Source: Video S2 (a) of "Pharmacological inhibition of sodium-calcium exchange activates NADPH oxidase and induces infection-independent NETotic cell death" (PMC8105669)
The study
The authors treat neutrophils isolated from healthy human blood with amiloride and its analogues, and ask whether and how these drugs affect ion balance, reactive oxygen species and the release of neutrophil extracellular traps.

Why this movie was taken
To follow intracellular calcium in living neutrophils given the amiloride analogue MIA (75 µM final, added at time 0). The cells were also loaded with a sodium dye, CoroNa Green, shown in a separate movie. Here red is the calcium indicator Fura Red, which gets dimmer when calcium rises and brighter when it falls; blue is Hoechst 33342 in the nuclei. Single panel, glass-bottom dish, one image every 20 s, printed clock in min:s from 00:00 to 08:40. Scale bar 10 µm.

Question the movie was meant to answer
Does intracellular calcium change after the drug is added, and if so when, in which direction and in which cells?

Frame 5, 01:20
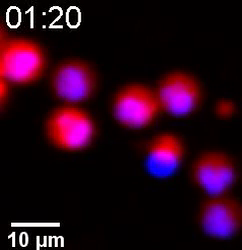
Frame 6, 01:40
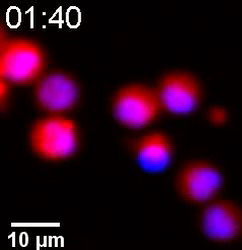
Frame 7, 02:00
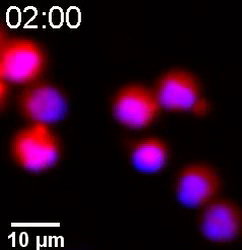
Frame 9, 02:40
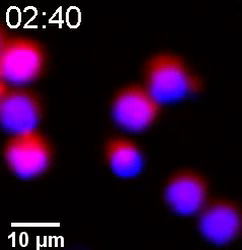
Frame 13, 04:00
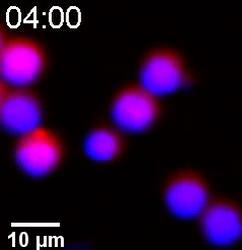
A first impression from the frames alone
The Hoechst channel fills whole cells and lights a fragment that had no nuclear signal, masking the lobed nuclei. Seen: lobed, compact Hoechst-stained nuclei give way between 02:00 and 03:20 to a smooth signal filling the round cell outline, and the nucleus-free fragment gains a faint signal. The signal then nearly levels off. Known: related amilorides (EIPA, HMA) fluoresce under 340–400 nm excitation and accumulate in cells. Inference: this channel probably reports MIA entering each cell, giving a per-cell drug-arrival clock. It also means that nuclear rounding, an early trap-formation step, cannot be scored from Hoechst here, and an automated count could mistake drug for swollen chromatin. Real chromatin loosening could be hidden beneath it.

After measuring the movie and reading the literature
Blue DNA channel fills with probable drug glow
About two minutes after the drug MIA was injected, the blue 'DNA' signal spread into the cytoplasm of all 8 neutrophils followed, most likely because the drug itself glows blue, so nuclear shape can no longer be read safely from that channel.

What is untested comes first: no movie has drug without Hoechst, so that MIA itself emits the blue light is inferred. What is seen is solid for one field.

In the MIA movie the blue channel shows compact, lobed nuclei until about 02:00, then fills the round cell outline over the next minute. Total blue rises 1.75-1.88 times in 7 of 8 cells, with half-rise at 136-147 s; the eighth, small with a compact, nearly saturated nucleus, rises 1.14 times. The least-blue part of the cell rises in 8 of 8, from below 9 to 30-89 grey levels. In the one cell that stays still, a nucleus-free strip goes from about 4 to 73 between 02:00 and 03:20, unsaturated. The docked fragment is one weak case, since a bright cell lies beside it.

With EIPA the cytoplasmic measure rises in 10 of 10 cells, two only weakly, and lobes often remain visible. In vehicle, 13 of 14 cells stay low at the same time; one doubles from 15 to 32. Ionomycin drops Fura Red quickly with lobes kept, although median blue per nucleus rises about 17%. Calcium bleed-through is therefore unlikely as the main cause.

Drug fluorescence explains this best. EIPA and HMA are known to emit near 420 nm and accumulate in cells. Chromatin filling the cell is disfavoured because total blue increases and because Fig. 4a shows compact nuclei after ten minutes of drug, fixation and washing, though MIA nuclei there look less segmented. One lysing EIPA cell lost its red dye and then about half its blue, but fell below its starting level, so more than drug was lost. Real, modest loosening could hide under the signal, as nuclei are clipped from frame 1.

The first reader's per-cell clock is not supported: the eight cells differ by less than one frame. A field-wide clock is plausible. Whole-field blue and CoroNa Green break at the same fitted 116 s with both drugs, against the paper's '3 min'. Per cell, CoroNa agrees within 20 s in 6 of 8 MIA and 6 of 10 EIPA cells, and Fura Red in only 4 of 8 and 1 of 10. The timing claim is thus suggestive only.

Fig. 3b shows the filled cells without comment. Nearest known work is PMC7118118; what remains new is MIA in live neutrophils and its confusion with Hoechst. The case is new, the kind is known.

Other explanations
1. Chromatin loosening as the main cause, about 7%. For: lobes vanish; EIPA nuclei look larger; MIA nuclei in Fig. 4a look less segmented; nuclear area rises 16% even with ionomycin. Against: total blue rises; DNA-free cytoplasm lights up in 1-2 min; Fig. 4a nuclei do not fill cells. A modest loosening under the drug signal is not excluded.
2. More Hoechst inside cells because dye efflux is blocked, or dye displaced from DNA, about 9%. For: Hoechst 33342 is a transporter substrate (general knowledge); untested here. Against: it should brighten DNA more than DNA-free cytoplasm.
3. Calcium-linked bleed-through of Fura Red, excited at 405 nm per Methods, about 2%. Against: ionomycin drops Fura Red with lobes kept. Its moderate blue rise keeps a small contribution open.
4. NAD(P)H or other autofluorescence, about 1% (inference, not tested).
5. Defocus, rounding or scaling, about 1%: background and red width unchanged; rounding may alter shape a little.

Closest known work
Nearest: PMC7118118 (opened). EIPA and HMA intrinsic fluorescence used to show accumulation in MCF-7 spheroids (4 h and 5 days) and fixed monolayers, mainly perinuclear puncta partly overlapping LAMP-1. Same: drug family, blue emission, accumulation. Left as new: MIA, live human neutrophils, diffuse filling within 1-2 min at 75 µM, and the confusion with Hoechst in a published ion-imaging movie.
PMC8869814 (opened by keyword) and PMC8133316 (opened by keyword): HMA effects; nothing on intrinsic fluorescence found. PMC8105669 (source, opened): shows but does not discuss it. PMC1968161 (not opened; abstract): MIBA, i.e. MIA, and EIPA as exchange inhibitors.

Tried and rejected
Rejected: defocus, rising background, plain time or light effect (vehicle).
Went against or failed: per-cell Fura Red onset does not match blue onset well (4 of 8 MIA, 1 of 10 EIPA); whole-field EIPA red fit found a break at 226 s; some fits hit the 40 s search limit; vehicle cell 4 reached 1.22x blue and vehicle cell 10 went 15 to 32 in cytoplasm, overlapping the weakest EIPA cells; ionomycin blue per nucleus rose about 17%, not tracked per cell; EIPA cell 6 barely changed (1.08x). Fragment spill not resolved. No per-cell arrival differences could be resolved. Searches found no paper on MIA fluorescence or Hoechst interference, in an open-access index only.

